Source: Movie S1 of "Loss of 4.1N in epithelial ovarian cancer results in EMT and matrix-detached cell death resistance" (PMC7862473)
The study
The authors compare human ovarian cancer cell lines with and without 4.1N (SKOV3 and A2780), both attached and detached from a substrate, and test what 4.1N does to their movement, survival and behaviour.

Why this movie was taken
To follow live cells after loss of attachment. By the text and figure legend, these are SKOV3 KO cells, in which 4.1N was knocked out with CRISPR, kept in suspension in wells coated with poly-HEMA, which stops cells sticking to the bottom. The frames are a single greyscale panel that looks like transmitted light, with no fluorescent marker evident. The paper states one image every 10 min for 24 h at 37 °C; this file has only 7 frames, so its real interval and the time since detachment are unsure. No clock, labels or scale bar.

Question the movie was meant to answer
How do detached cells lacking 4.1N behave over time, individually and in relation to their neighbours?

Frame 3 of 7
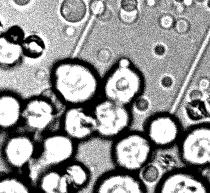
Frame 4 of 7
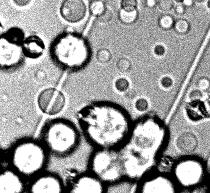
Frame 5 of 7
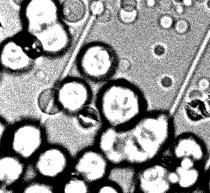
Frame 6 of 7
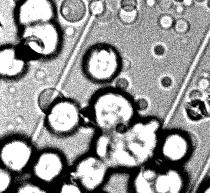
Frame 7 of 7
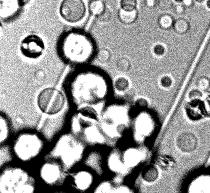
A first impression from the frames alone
One cell appears to hold its place while the others are carried away, then is gone. Seen: from frame 3 to 4 the central group moves by more than a cell width, but the upper-left cell and the dark round body on it barely shift. A cell remains near there through frames 5-6. In frame 7, when the visible cells shift together toward the upper left, that spot is empty apart from the stationary refractile body. Inference: this cell may be transiently anchored to the dish, to a coating defect or to the refractile body, despite poly-HEMA. Residual anchorage would matter for any claim about fully detached cells. Alternatives are locally slow fluid near the field edge, or replacement by a different cell between widely spaced frames.

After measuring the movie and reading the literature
A floating cell briefly stayed put near debris
In one interval (10 minutes by the authors' label) one floating cancer cell, with a dark particle on it, stayed put beside fixed debris while six measured neighbours drifted about a cell width; why it stayed is untested, and its later absence fits ordinary drift out of the picture.

What cannot be settled comes first: with seven frames, one movie and no contact image, the cause of this event is untested.

Cells on a non-stick coating should roll with any movement of the medium, and in this movie almost all do. Fig. 4B shows the same frames labelled 0 to 60 min, so the interval is 10 min by the authors' label. Debris on the plate stays within about 1 px, so the movement belongs to the cells.

The observation holds, for one cell in one interval. Between frames 3 and 4, six of six tracked cells shift 32-53 px down and right. Separate matching of their upper caps confirms five; the sixth has two equal peaks. The cell at the upper-left edge, with a dark particle on it, matches within 2 px at correlation 0.93, against 0.67 for the next-best place. None of 36 other cell-steps matches in place. A smooth flow fitted to the six misses the cell by 45 px, against 3-22 px for them.

It was not anchored throughout. It moves about 5-11 px in the intervals on either side, and its identity outside frames 3-5 is not proven. Its absence in frame 7 needs no special event: three upper cells move in a way that would carry it out of the frame, although a fourth, lower cell moved the other way.

Why it stayed is inference. The dark particle touches a fixed refractile body lying in the path of the drift, and the later reversed drift leads away from it. A snag or one-sided block explains hold and loss, and I give it 35%. Against it, a cell covering a second fixed body was carried off in the same interval, and other cells overlap the first body and move on. Adhesion to a coating gap (20%), slow fluid or a return excursion (20%) and attachment to cells outside the frame (15%) remain. Replacement is unlikely, though the granules changed.

The paper passages I read do not mention it, and Fig. 4B crops the cell out at 20-60 min. The nearest known result is a protocol warning that uneven poly-HEMA lets cells attach; drifting against deliberately tethered tumour cells has also been filmed. What is left is a single filmed instance. It says nothing about 4.1N and does not show that cells in this assay are generally attached. It is a small technical caution.

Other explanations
1. Adhesion to a coating gap or to debris (first reader's reading), about 20%. For: stillness within 2 px; uneven poly-HEMA can let cells attach. Against: the cell is round, inner granules change between frames 3 and 4, it moves about 5-11 px in neighbouring intervals, and is gone after weaker drift. No contact image.
2. Locally slow fluid, or moved away and came back, about 20%. For: drift is uneven (F 32 px; B moves opposite to the others in 6-7), and only net moves are seen. Against: affine miss 45 px; cell G appears nearby in frame 4 with no match in frame 3 and an empty upstream point, so it probably moved farther; return within 2 px would be a coincidence.
3. Held by unseen cells beyond the left edge, about 15%. For: UL is cut by the edge and cells lie there in frame 1. Against: B, also at the left edge about 60 px below, moves 53 px.
4. Replacement by another cell in 3-4, about 6%. Against: NCC 0.93-0.94 at 0-1 px, 0.67 or less elsewhere in frame 4. Granules differ, so cell identity rests on outline and the dark particle.
5. Stage drift, repeated frame or display artefact, about 4%. Against: debris fixed, other cells change. Saturation limits internal texture.

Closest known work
Nearest: PMC13346887 (opened), a poly-HEMA protocol warning that uneven or undried coating can let cells attach in uncoated areas. Same coating and a possible cause. Left as new: only one filmed instance of a cell held for one interval, cause unknown.
PMC4891134 (opened): untethered tumour cells drift over a non-adhesive surface, lipid-tethered ones stay while debris passes. Same contrast; breast cells, deliberate tether, another coating.
PMC13686043 (opened): movement of suspension cells during time-lapse as a known problem; poly-L-lysine used to hold them.
PMC7787963 (opened): fibroblast velocity tracked on poly-HEMA; no single held cell in the passages read.
PMC8834106 (opened): detached ovarian lines including SKOV3 carry microtentacles, a possible route to weak attachment; no poly-HEMA retention in the passages read.

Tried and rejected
Stage drift: rejected. Distance-transform segmentation missed or split touching cells; replaced by seeded circle fits with links chosen by eye. Circle fits for C and D in frame 4 reached the search limit and whole-cell matching failed; upper-cap matching confirmed D and left C tied. Matching of fixed body 2 fails when covered; inspected by eye instead, and it speaks against snagging. Granules as proof of identity: not usable. Rim tracking fails in 2-3 and is wrong in 5-6. Dark-body position in frames 1, 5 and 6 merges with halos. Searches on drift in wells and poly(HEMA) defects gave no closer case.

